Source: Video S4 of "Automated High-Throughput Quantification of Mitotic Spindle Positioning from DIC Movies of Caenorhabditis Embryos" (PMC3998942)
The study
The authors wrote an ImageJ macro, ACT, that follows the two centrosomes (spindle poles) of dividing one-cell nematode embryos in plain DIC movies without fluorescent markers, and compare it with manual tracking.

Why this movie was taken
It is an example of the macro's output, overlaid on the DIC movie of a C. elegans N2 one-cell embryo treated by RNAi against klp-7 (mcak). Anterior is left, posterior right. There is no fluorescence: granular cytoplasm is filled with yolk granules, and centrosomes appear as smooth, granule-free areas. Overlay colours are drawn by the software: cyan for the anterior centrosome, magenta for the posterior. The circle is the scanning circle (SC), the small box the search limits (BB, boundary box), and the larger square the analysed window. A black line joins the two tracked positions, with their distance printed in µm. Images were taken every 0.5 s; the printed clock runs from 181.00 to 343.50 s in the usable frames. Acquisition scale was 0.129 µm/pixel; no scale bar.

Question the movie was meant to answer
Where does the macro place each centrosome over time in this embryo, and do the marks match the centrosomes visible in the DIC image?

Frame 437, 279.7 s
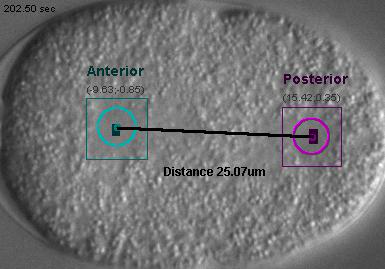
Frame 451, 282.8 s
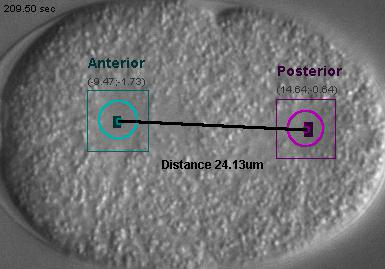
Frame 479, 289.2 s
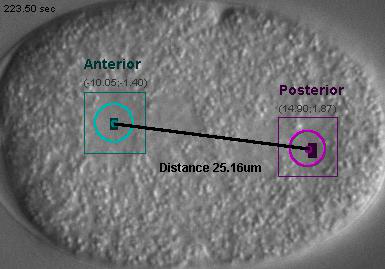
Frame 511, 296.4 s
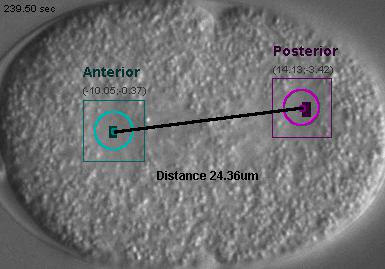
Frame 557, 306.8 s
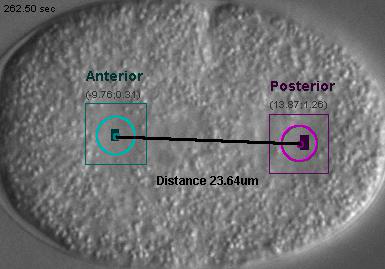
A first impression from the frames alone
After the spindle splits, the two poles seem to rock at different rates. Seen in frames and the position plot: the posterior pole turns near 225, 243, 255–260, 281, 305, 323 and 340 s on the embryo's clock, a full cycle of roughly 30–45 s. The anterior pole is at one side near 210 s, the other near 250–262 s, and back at the first near 292–297 s, a cycle nearer 85 s. Established knowledge: in an intact one-cell spindle the poles rock mostly in opposition at a shared period. Inference: loss of the midzone may have left each aster oscillating by itself, with its own cortical dynein supply and microtubule length setting its pace. The notes describe opposed and same-direction episodes separately, but not this mismatch. Drift between two frequencies would explain why the phase relation keeps changing.

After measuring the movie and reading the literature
Separated spindle poles: two rocking rates not established
After this one worm embryo's spindle snapped, its back pole rocked about every 39 seconds while its front pole moved less and irregularly, and the data do not show that the front pole has a slower rhythm of its own.

The test that matters most came out against the claim, and the decisive replication cannot be run. In one klp-7(RNAi) embryo, the only one available, the front pole's velocity shows no significant rhythm after the split (p = 0.21-0.28), while the same test detects the back pole and both wild-type poles. There is no second klp-7 embryo, and the raw companion movie ends at the split.

In a normal one-cell embryo, cortical pulling rocks the spindle and its poles move in opposition. The wild-type movie shows this at 24-25 s, r = -0.88. In the klp-7 embryo the spindle snaps at about 138-165 s. The back pole then rocks at about 39 s. A second estimate of its position (r = 0.92), granule flow below it (r = 0.85) and the authors' manual curve (Fig. 4D) agree.

The front pole looks slower in the position track, at about 75 s. That value moves between 37 and 83 s with analysis choices, and the proposed 85 s cycle leaves out a dip at 273 s and a peak at 282 s. Granules in 3 of 3 windows around the front aster move with 31-35 s periods and almost no power at 65-95 s. If the front pole shared the back pole's rhythm under slow noise, the apparent mismatch would arise in 62-75% of simulated runs.

Several measurements favour the first reader. Frames 375-600 alone give a 59.5 s front period (p = 0.010) against 37 s at the back, and the independent front estimate peaks at 82 s (p = 0.055). Six of eight overlapping windows are mismatched, against 12% in wild type. The front aster skips a beat at 200-245 s. Coherence between poles is not significant, so a shared rhythm is not shown either. Granule flow may be general stirring: one window that does not follow its pole also shows a 35.5 s rhythm. My simulation borrows its noise from the front track, so it shows only that the mismatch is uninformative.

What is seen, then, is slow large posterior rocking and weak irregular anterior motion in one embryo. A separate anterior rate, the loss of coupling and any mechanism are untested or unsupported. The slow rocking itself is expected: klp-7 depletion is reported to raise posterior amplitude and lower frequency at both centrosomes (PMC13340844), and spindle breakage is its classic phenotype (PMC4500558). The paper plots the posterior rocking; the anterior track appears only in the movie. I score the two-rate finding as not real on this evidence, with about a one-in-five chance that real uncoupling lies beneath.

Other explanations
1. Two free-running asters with different frequencies, about 20%. For: 59.5 against 37 s in frames 375-600, the windowed mismatch, no significant coherence, a skipped anterior beat at 200-245 s. Against: no anterior velocity rhythm, unstable period, about two slow cycles, flow at 31-35 s.
2. Anterior aster not oscillating, only fluctuating in cytoplasm stirred by the posterior pole or furrow, about 25%. For: velocity like a random walk; anterior far flow opposes the posterior pole at 166-240 s (coherence 0.97, phase -162 deg, none of 500 surrogates as high). Against: regular smooth-centre and flow beats after 240 s; but far-flow coherence with the posterior is then not significant (0.47, p = 0.76).
3. Tracker error: contributor, not main cause. Posterior agrees with the smooth centre and with the manual curve. Anterior agrees less (r = 0.73, median difference 7 px) and has no published manual transverse check.
4. Embryo drift: excluded vertically, at most 0.4 px.

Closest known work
Nearest, opened: PMC13340844. klp-7(RNAi) increased posterior oscillation amplitude and decreased frequency at both centrosomes, with only mild midzone alteration; spd-1(RNAi) gave no detectable oscillation change. Same: slow, large posterior rocking. Left as new: only a possible loosening of the opposed rhythm after a full split, seen in 1 embryo and not established.
PMC4500558 (opened): klp-7 spindle-break, more astral and fewer midzone microtubules. Same: the split. No rocking periods in the passages returned.
PMC5794175 (opened): intact spindles of 42 species; out-of-phase rocking; anterior and posterior frequencies covary (R = 0.86).
PMC11297845 (opened): model of noise-driven irregular pole oscillation; no split-spindle test in the passages returned.
PMC12621997 (opened): klp-7 and anaphase A; the rocking terms searched were absent.
PMC7511230 (not opened, abstract): cortical force model.
No paper found reports two pole frequencies after a split; older spindle-severing papers were not reached.

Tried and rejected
Label-masked smooth centre failed in wild type (r = 0.45, 0.17). The earlier version was kept, but the control that overlay masks do not bias it failed with a check, so it is not proven independent of the overlay. Flow inside the overlay squares failed in wild type (r = 0.11, 0.19). Cumulative outside flow gave a false 115.5 s wild-type posterior period, so flow velocity was used. Band-passed periods were not used: filtered random walks give 28-54 s. AR(1) position tests miss real wild-type rocking over the long window. Coherence surrogates settled nothing over the whole interval. Part of a check crashed; a velocity version with a random-walk null was run in a check. Not runnable: raw post-split images, a second klp-7 embryo, labelled centrosomes, midzone-cut or spd-1 embryos.

